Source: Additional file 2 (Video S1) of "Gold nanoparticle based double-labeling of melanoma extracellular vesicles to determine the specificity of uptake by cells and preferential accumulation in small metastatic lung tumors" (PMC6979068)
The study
The authors load B16F10 mouse melanoma cells with folic acid-conjugated gold nanoparticles (AuNP-PEG-FA), aiming to obtain gold-labelled extracellular vesicles (EVs) from them, and use fluorescence and gold measurements to study where such EVs go in cultured cells and in mice.

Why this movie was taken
It is a check made before gold-labelled EVs were isolated. Live B16F10 cells transiently express CD63-RFP (magenta), a marker of multivesicular bodies/late endosomes and EVs. They were pulsed with 1 nM AuNP-PEG-FA (cyan) for 30 min, then given AuNP-PEG-FA again together with transferrin-Alexa Fluor 488 (yellow), an endocytosis marker, and filmed by confocal microscopy at 37 °C. Three stacked panels show the same field; judging by the colours, top is yellow plus cyan, middle magenta plus cyan, bottom all three. The printed clock runs from 0.00 to 11.70 min over 40 frames, about 18 s apart (the methods say 30 s). No scale bar is visible in the supplied frames.

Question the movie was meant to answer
Where is the nanoparticle signal relative to the transferrin and CD63 signals, and does this change over time?

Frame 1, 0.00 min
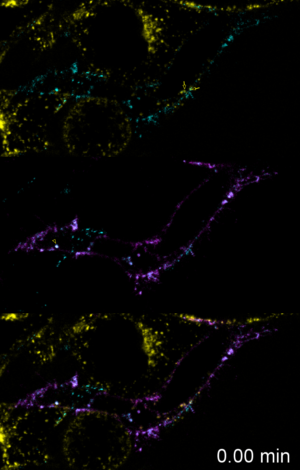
These B16F10 melanoma cells are sorting two kinds of cargo through one endocytic network. Transferrin normally enters with its receptor through clathrin-coated pits, reaches early endosomes within minutes and largely recycles to the surface. CD63, a tetraspanin, is concentrated in late endosomes and multivesicular bodies, whose internal vesicles can be released as exosomes, but some also cycles through the plasma membrane. Folate-conjugated gold probably binds folate receptors and is then internalised. The experiment asks whether gold shares compartments with transferrin, with CD63, or passes from one to the other.

Uptake is already under way: transferrin fills scattered puncta in several cells and clusters beside a dark, unlabelled nucleus, as expected of sorting and recycling endosomes. CD63-RFP is restricted to a narrow, elongated profile, consistent with transient expression in few cells, and much of it lines the margins and projections, suggesting a surface or near-surface pool besides vesicles. Gold mostly follows this CD63-rich profile, including a bright double-positive spot marked by an arrowhead, while other gold puncta lack CD63. Gold meets transferrin at only a few sites, such as the marked margin. This mixed state fits the earlier 30-min pulse plus fresh gold, but overlap at this resolution cannot separate surface-bound from enclosed particles, and bleed-through from CD63-RFP remains possible.

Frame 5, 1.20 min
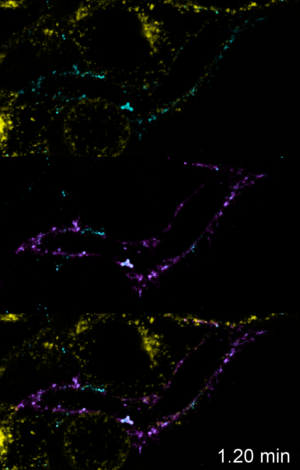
Gold and CD63 come together most clearly at one site in the narrow middle of the CD63-expressing cell. Faint double-positive puncta there become a bright, three-lobed cluster within about 0.3-0.6 min, which then stays put and has little transferrin. Both signals rise together, so this is probably several gold-bearing late endosomes or multivesicular bodies gathering or moving into the focal plane, rather than fresh uptake filling one compartment. A surface aggregate on CD63-rich membrane is also possible.

Elsewhere, loose gold puncta beside a CD63-rich protrusion draw into a compact row that remains almost free of CD63 and transferrin. Such gold argues against bleed-through from CD63-RFP as the sole source of the gold signal. CD63 puncta between the cell's margins thin out, leaving a clearer outline, so vesicle movement or a slight focal change may contribute. Transferrin keeps its cluster beside the nucleus while individual puncta shift, as expected of continuing endosomal traffic. No transfer of gold from transferrin to CD63 compartments is resolved.

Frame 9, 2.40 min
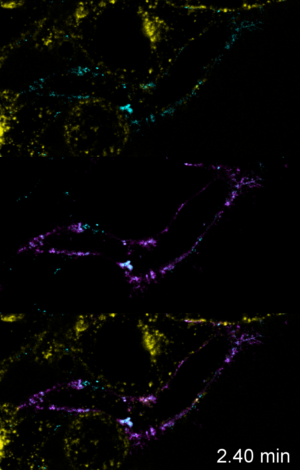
The CD63-expressing cell keeps most of its gold in CD63-rich zones while its margin remodels. The three-lobed gold-CD63 cluster holds its place and brightness with little transferrin, so it behaves as a stable store or anchored aggregate rather than passing traffic. On the opposite margin of the narrow middle, a CD63 patch becomes denser and is mixed with transferrin and, by the end, some gold. This could be early and late endosomes crowding together, or cargo on shared surface membrane; true mixing in one compartment is not resolved.

The CD63-poor gold row rearranges without visibly gaining CD63: it broadens by 1.8 min, then breaks into fewer puncta, some scattered and some crowded against the neighbouring CD63-rich lump. Its particles are probably separate small carriers or surface-bound clusters, some of which left the focal plane. The CD63-rich protrusion beside the row has shortened into that lump against the margin, while the cell's far tip becomes more splayed, consistent with active membrane remodelling. No clear gold handover from transferrin to CD63 is seen.

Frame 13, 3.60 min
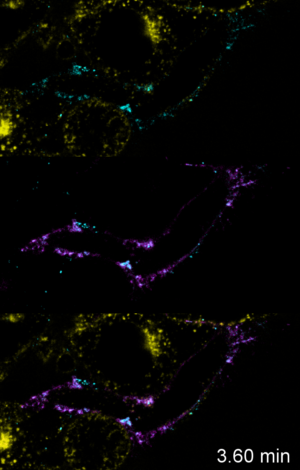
The CD63-expressing cell holds most of its gold along CD63-rich margins, but one site gains signal. In the patch across the narrow middle from the three-lobed cluster, transferrin, CD63 and diffuse gold are intermingled until about 3.3 min; CD63 and gold then brighten together into a compact spot by 3.6 min. Gold-bearing late endosomes are probably gathering there or coming into focus, as with the first cluster. The joint rise does not show that gold left a transferrin compartment.

The CD63-poor gold row gathers again by 3.0 min beside the CD63-rich lump and persists without gaining CD63, so its carriers or surface clusters probably stay nearby and partly move in and out of focus.

In the rounded neighbour, transferrin puncta that had spread over the interior by 2.7 min become sparser there, leaving a ring around a darker core much as at the start. The core is probably a nucleus or another region poor in endosomes. A slight focal shift could therefore contribute to these changes, including the fading CD63 on the thin margin toward the far tip.

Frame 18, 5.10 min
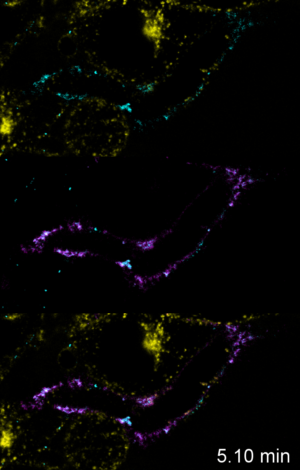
The CD63-expressing cell is redistributing gold within its CD63-rich zones rather than filling them evenly. At the end away from the splayed tip, diffuse double-positive puncta condense from about 4.2 min into a brighter band along the margin, probably as gold-bearing late endosomes or surface clusters gather. The three-lobed cluster stays fixed, again behaving as a stable store or anchored aggregate. Across from it, the compact CD63-gold spot is brightest at 4.2 min and loosens from 4.5 min into a patch where transferrin and gold remain intermingled, so that gathering was short-lived.

The CD63-poor gold row fades by about 4.2 min, leaving mainly one punctum, so its carriers have moved on or left focus. Along the long outer margin, transferrin and gold puncta now alternate where CD63 is sparse, suggesting neighbouring carriers more than a shared compartment.

Transferrin beside the large nucleus draws in from an elongated strip along the nuclear edge toward a rounder, denser mass, consistent with endosomes gathering in a recycling centre. Puncta now cover more of the rounded neighbour's darker interior, so focal drift remains likely. No gold handover is resolved.

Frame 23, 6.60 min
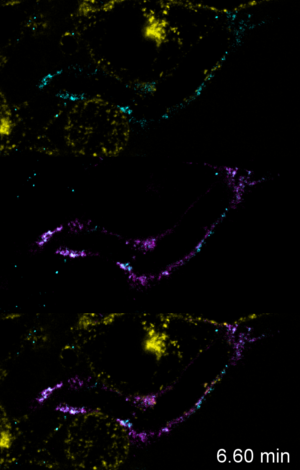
The CD63-expressing cell loosens its most stable gold store. The three-lobed gold-CD63 cluster keeps its shape until about 5.4 min, then stretches along the margin toward the neighbouring CD63-rich stretch, nearly closing the gap between them by 6.3 min. Its gold falls by about a fifth while its CD63 changes less. I called it a stable store or anchored aggregate; it is evidently deformable, probably a group of carriers or surface clusters partly separating as the membrane shifts. Loss of focus may contribute, but alone should dim both markers.

At the end away from the splayed tip, the trailing CD63 tail disappears around 6.0 min while the double-positive band beside it becomes compact, consistent with local retraction. Along the long outer margin toward the splayed tip, gold and CD63 both increase, and CD63 forms a more continuous line through the gold and transferrin puncta, so the three markers lie closer there, without proof of a shared compartment. Across the narrow middle, gold weakens in the CD63-transferrin patch.

Transferrin stays concentrated beside the large nucleus with little gold, while it thins in the cells beyond, probably because they are leaving the section. Still no handover is resolved.

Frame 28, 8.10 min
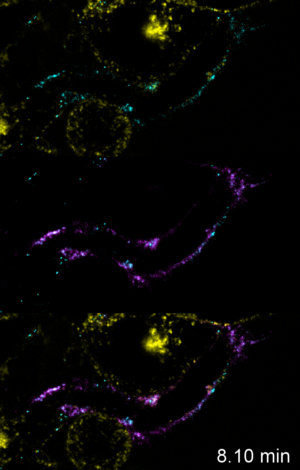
The CD63-expressing cell gathers gold again in the patch across the narrow middle, now with transferrin alongside. Diffuse CD63, transferrin and gold there draw into a compact triple-positive spot between about 7.2 and 7.8 min. This second condensation at the same site suggests a recurring meeting point for early and late endosomes, or a fold of cargo-rich membrane. The three signals occupy the patch together, so it is not evidence of handover. On the long outer margin, gold continues to gather along the CD63 line, and a transferrin-rich spot also sits against both.

At the end away from the splayed tip, the double-positive band is richest in gold at 7.2 min, then loses about a third of it by 7.8 min and thins into a streak along the margin. The opposite lump broadens and is less bright in gold; gold puncta with little CD63 reappear beside it. The three-lobed cluster stays recognisable but dimmer in gold, so its loosening did not disperse the store. The rounded neighbour's transferrin is again more ring-like, so focal drift could contribute to these changes.

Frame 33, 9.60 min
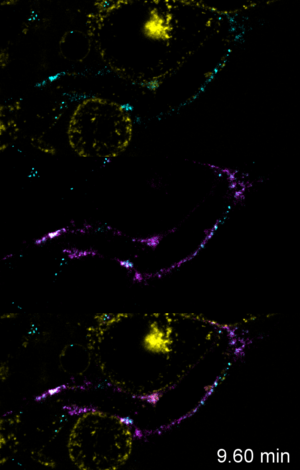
The CD63-expressing cell concentrates gold at two CD63-rich sites while losing it from a third. The three-lobed cluster tightens by about 9.0 min, its CD63 and gold brightening together, so the store has regrouped. In the band at the end away from the splayed tip, a double-positive spot brightens sharply at 9.6 min, probably as late endosomes or surface clusters crowd together. Across the narrow middle, the triple-positive spot loosens from 8.7 min and loses much of its gold but keeps CD63 and transferrin, so that meeting was again brief. This gold could have moved away or left focus; it was not followed elsewhere.

Beside the large transferrin-rich cell, a thin transferrin-lined ring widens about 1.7-fold between 8.4 and 9.3 min, then holds its size. A CD63-poor gold punctum sits on one flank until about 8.7 min and fades by 9.0; another spot appears about a quarter turn along the rim from 9.3 min, so movement of one particle is not established. The ring is probably a membrane bleb or large vacuole. It widens without an equally abrupt change in neighbouring cells, which favours real expansion over a sudden focal step. Slower focal drift remains likely, because transferrin in the neighbour at the field's edge steadily dims. No gold handover is resolved.

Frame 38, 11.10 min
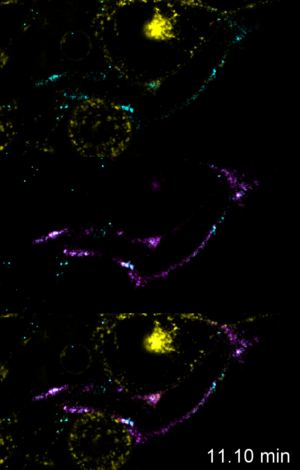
The CD63-expressing cell still holds its gold along CD63-rich margins, with local clusters forming and loosening while the overall pattern stays the same. The bright gold-CD63 spot at the end away from the splayed tip dims by about 10.2 min and spreads along its streak, so that crowding was brief. On the long outer margin, gold forms a brighter stretch around 10.2-10.5 min, then thins, while the transferrin-rich spot beside it disappears. At the splayed tip, a compact double-positive spot brightens from about 10.2 min, probably as late endosomes or surface clusters collect there. The three-lobed cluster persists, again a durable store, and the patch across the narrow middle keeps all three markers.

More gold puncta with little CD63 now appear around the cell's end and in cells without visible CD63-RFP, so some gold stays outside CD63-rich zones. The rounded neighbour's transferrin ring fills with puncta, so focal drift could explain some of these changes. A faint CD63-channel signal lies over the intense transferrin cluster, either weak CD63 expression or bleed-through. It is nearly absent over transferrin of moderate brightness, so bleed-through should not create the CD63 signal in the triple-positive patch. No gold handover is resolved.

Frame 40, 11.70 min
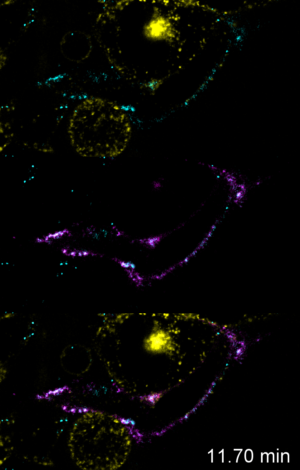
The CD63-expressing cell ends the movie with gold still concentrated along its CD63-rich margins, and only local groupings have changed. On the long outer margin, the brighter gold spots near the splayed tip break up by 11.4 min into finer beads along the CD63 line, with one double-positive spot standing out further along at 11.7 min. Gold-bearing carriers or surface clusters are probably redistributing there. The lump beside the rounded neighbour resolves into separate double-positive puncta, while the compact spot at the splayed tip loosens and re-forms within 0.6 min, so such gatherings are short-lived or move through focus. The three-lobed cluster persists.

Transferrin remains densest beside the large nucleus, largely without gold, and meets gold and CD63 mainly in the patch across the narrow middle. Over 11.7 min, gold is associated with CD63 far more than with transferrin, where overlap is little above chance. CD63-poor gold puncta now make up about a third of those in view, compared with about a fifth early on, probably in part because the section now crosses different parts of the neighbouring cells. The main pattern was present at the start, probably reflecting the earlier pulse; neither handover nor EV release is resolved.

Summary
These melanoma cells handle two cargoes in largely different places. Transferrin normally enters through clathrin-coated pits and passes through early and recycling endosomes. Here it is already punctate at 0.00 min. Beside the large nucleus, an elongated strip of it draws into a round, dense mass by about 5.4 min, consistent with gathering in a recycling centre. In the one cell clearly expressing CD63-RFP, CD63 lines margins and protrusions around an interior nearly empty of all three markers, probably late endosomes near the surface plus surface membrane. In HeLa cells, newly made CD63 passes transiently through the plasma membrane before settling mainly in late endosomes [PMC8289845]. Most gold follows CD63 from the start.

Local groupings then change. A three-lobed gold-CD63 cluster forms by about 0.6 min, loosens after 5.4 min, regroups by 9.0 min and persists to 11.70 min. Across the narrow middle, the markers condense briefly around 3.6-4.2 and 7.2-7.8 min. The band at the end away from the splayed tip is rich in gold at 7.2 and again at 9.60 min, while that end retracts around 6.0 min. These changes suggest clustering and separation of carriers or surface aggregates. Transferrin also fades strongly in cells beyond the large one, so focal drift probably contributes. Each marker's total displayed signal stays nearly constant, probably through intensity correction, so brightening shows redistribution, not the amount taken up. Neither maturation nor EV release is resolved.

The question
The movie answers this partly. Gold lies mainly with CD63 throughout: about 70-85% of its bright signal overlaps CD63, against 10-20% when one image is shifted slightly. Its overlap with transferrin is only a few percent, little above chance. The three-lobed cluster and the end band hold gold and CD63 with little transferrin. Transferrin meets both in the middle patch and along the outer margin, while its perinuclear mass holds little gold. CD63-poor puncta rise from about a fifth to a third of gold puncta late on, opposite to the change expected if gold were increasingly entering CD63 compartments, though focal drift may explain it. I see no handover from transferrin to CD63 compartments. The earlier 30-min pulse blurs entry order, and one optical section of one expressing cell cannot separate surface from internal gold.

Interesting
First, neighbours without visible CD63-RFP hold much less gold, despite abundant transferrin. CD63 expression or transfection might increase gold binding, or folate receptor levels might differ. Bleed-through from CD63-RFP is unlikely to be the main cause, because gold relative to CD63 is several-fold lower on the thin margin than in the three-lobed cluster. The contrast is clear, but its cause is uncertain. Compare RFP-only, CD63-RFP and untransfected cells, with no-gold and free-folate controls.

Second, a thin transferrin-lined ring beside the large cell, visible from about 2.4 min, widens about 1.7-fold between 8.4 and 9.3 min and then holds its size, with gold on its rim. It could be a bleb, a swelling vacuole or a structure entering focus; the lack of a matching jump in its neighbours favours real expansion. I am fairly sure of the ring, unsure of its identity. Z-stacks with membrane and fluid-phase dyes would distinguish these.

Third, the three-lobed cluster lasts about 11 min while nearby groupings dissolve. It could be docked multivesicular bodies or aggregated gold on the surface. Its persistence is clear, its location is not. Surface quenching or washing, then correlative electron microscopy, would test this.

